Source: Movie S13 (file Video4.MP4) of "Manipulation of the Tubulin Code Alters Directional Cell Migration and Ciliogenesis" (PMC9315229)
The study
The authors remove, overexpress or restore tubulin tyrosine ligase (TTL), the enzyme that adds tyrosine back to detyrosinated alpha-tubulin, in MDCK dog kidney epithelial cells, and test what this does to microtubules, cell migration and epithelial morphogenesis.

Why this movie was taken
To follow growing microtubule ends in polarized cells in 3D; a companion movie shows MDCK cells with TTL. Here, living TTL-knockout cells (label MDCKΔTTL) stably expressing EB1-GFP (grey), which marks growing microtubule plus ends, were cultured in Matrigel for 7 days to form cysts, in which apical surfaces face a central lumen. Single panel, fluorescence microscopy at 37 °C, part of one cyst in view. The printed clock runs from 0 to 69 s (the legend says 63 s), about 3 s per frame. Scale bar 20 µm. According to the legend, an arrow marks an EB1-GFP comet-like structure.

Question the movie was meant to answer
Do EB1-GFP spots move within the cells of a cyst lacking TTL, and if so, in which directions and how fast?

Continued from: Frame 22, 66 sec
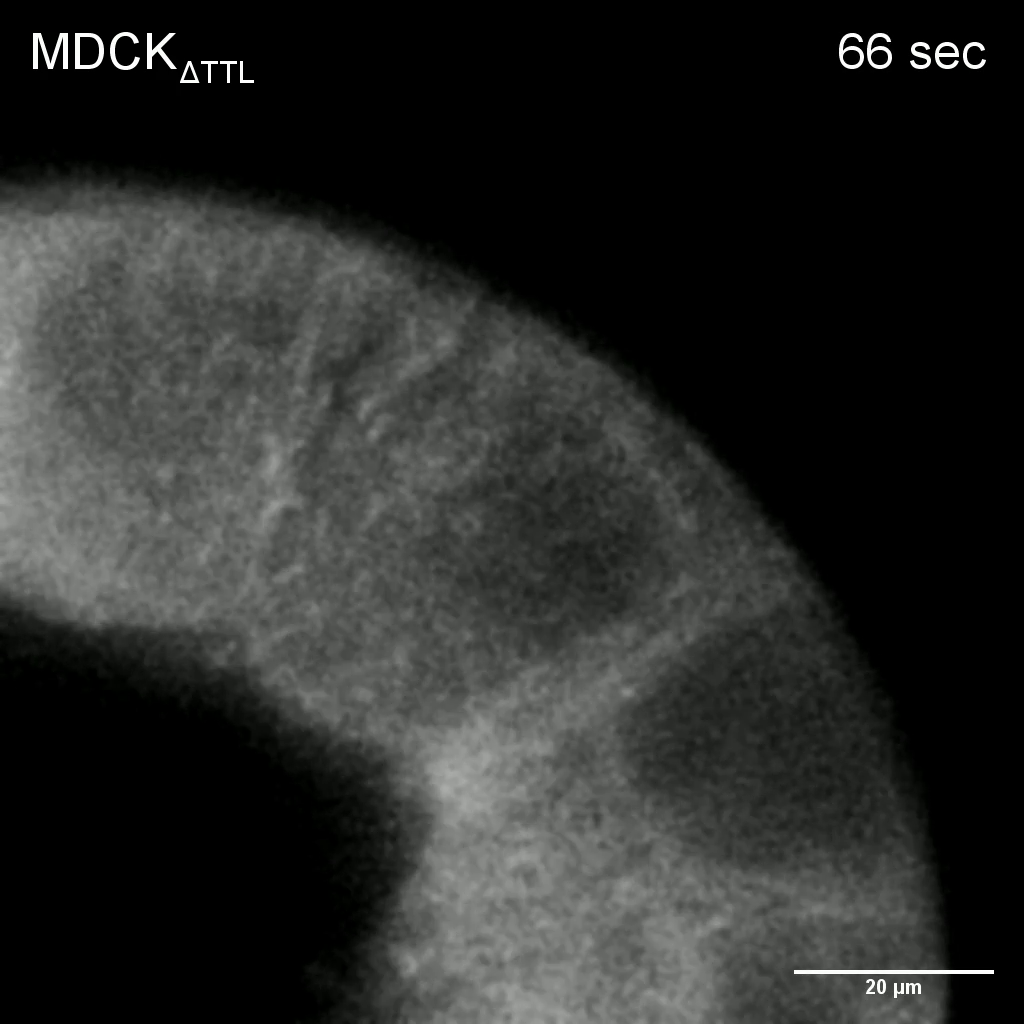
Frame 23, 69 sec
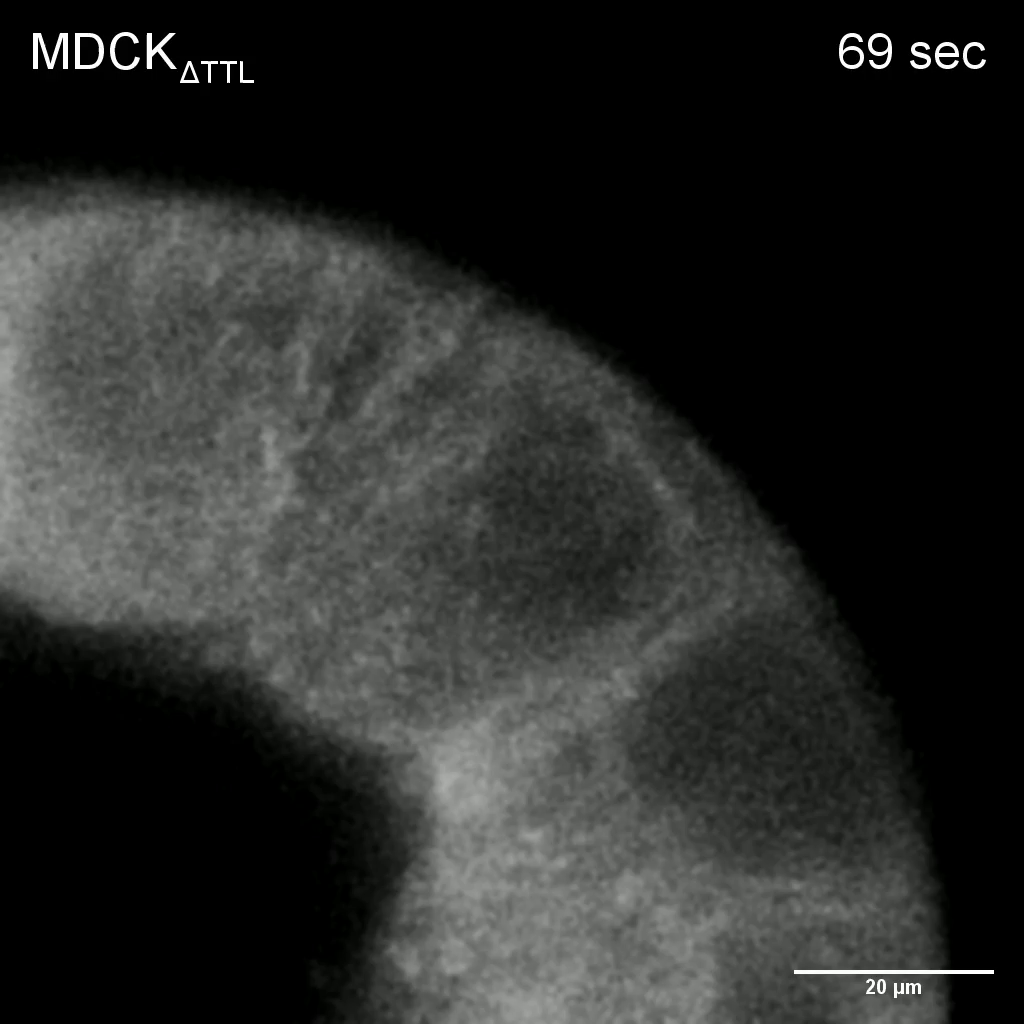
EB1 stays on the lateral-border microtubules through the last interval without travelling. The two foci on the border rejoin into one curved line about 6-7 µm long, with the upper part shifting only about 0.5 µm, which fits paused ends or bundled lattice. In the basal half of the middle cell, the long oblique streak keeps its path and strength, nearly continuous over about 11 µm, which supports a persistent microtubule or bundle with varying EB1 occupancy or focus. A similar streak sharpens between this cell's nucleus and its basal surface, running roughly parallel to that surface, so not every filament is apicobasal. The short streak near the lumen is lost, with no direction to report.

Over 69 s, EB1 binding keeps remodelling without TTL while the epithelium stays polarized. The best case for a growing end is the comet beside the nucleus in the cell beyond the bright border, which travelled basally at about 0.2 µm/s before fading; the arrowed patch hardly moved after 9 s. One such track shows that plus ends can still grow, but not how often or whether TTL loss changes their speed.

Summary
MDCK cells without TTL maintain a polarized, single-layered cyst wall around an open lumen for 69 s, while their EB1-bound microtubules are remodelled within seconds. EB1 recognizes newly assembled tubulin and does not need the terminal tyrosine, so it can mark growing ends in these cells. Much EB1-GFP is diffuse, leaving the probable nuclei dim. The patch under the authors' arrow lies 5-6 µm from the lumen; it shifts about 0.6 µm apically from 6 to 9 s, then stays within about 0.5 µm until 24 s and is gone by 30 s. In the cell beyond the bright border, a faint streak beside the nucleus creeps basally from 18 to 36 s, and from 42 to 57 s a clear comet-like streak travels basally on the same path before fading. In the cell on the other side of the middle one, an apical focus holds its place from 12 s to about 51 s. Between 42 and 57 s, an oblique streak merges into that cell's lateral-border line, probably joining a bundle. From 60 to 69 s, EB1 strengthens along a long path in the middle cell's basal half, suggesting lattice or a bundle rather than one comet.

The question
Yes, for a few. The best track is the comet-like streak beside a nucleus: its leading edge moves basally at about 0.2-0.3 µm/s from 42 to 54 s and its brightest point at about 0.15 µm/s. The fainter signal on the same path moved basally at about 0.16 µm/s from 18 to 36 s; these may be two ends in succession. A second, weaker candidate creeps toward a lateral border and the base at about 0.1 µm/s from 6 to 30 s. Basal travel is what an array with apical minus ends predicts, as reported in MDCK cysts with TTL (PMC5356440). Apical growth is only weakly supported, because the arrowed patch makes one 0.6 µm step and then stops. Most other foci stay within about 0.5-1 µm. The 3 s interval, low contrast and single plane prevent a speed or direction distribution. The companion MDCK cyst shows brighter, more numerous EB1 spots, but expression and focus may differ between single cysts, so TTL's effect cannot be read from this pair.

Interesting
First, EB1 traces streaks far longer than a usual comet (about 13-15 µm at 60 s, 11 µm at 69 s). This could mean lattice binding, perhaps from EB1-GFP overexpression, or several ends on a bundle. Confidence is moderate that these are not single comets. Faster volumetric imaging with a tubulin label, in low-expressing cells, would test it.

Second, an apical EB1 focus stays within about 1 µm for some 40 s while streaks come and go from it. It could be a centrosome, another anchoring site or a cluster of paused ends; confidence is moderate that it is a fixed site. A centrin or gamma-tubulin label would tell.

Third, an oblique EB1 streak joins a lateral border from 42 to 57 s. Microtubules may zipper together or be captured by the lateral cortex; confidence is low to moderate, since drift through focus could look similar. Membrane and tubulin labels, with perturbation of crosslinkers or cortical anchors, would help.

Fourth, EB1 stays concentrated at the apical end of the border between the middle cell and its other neighbour, from 0 to 69 s. This could be a microtubule-organizing region or simply thicker cytoplasm. The enrichment is clear, its cause uncertain. CAMSAP or ninein staining, free GFP as a volume control, and nocodazole washout would separate these.

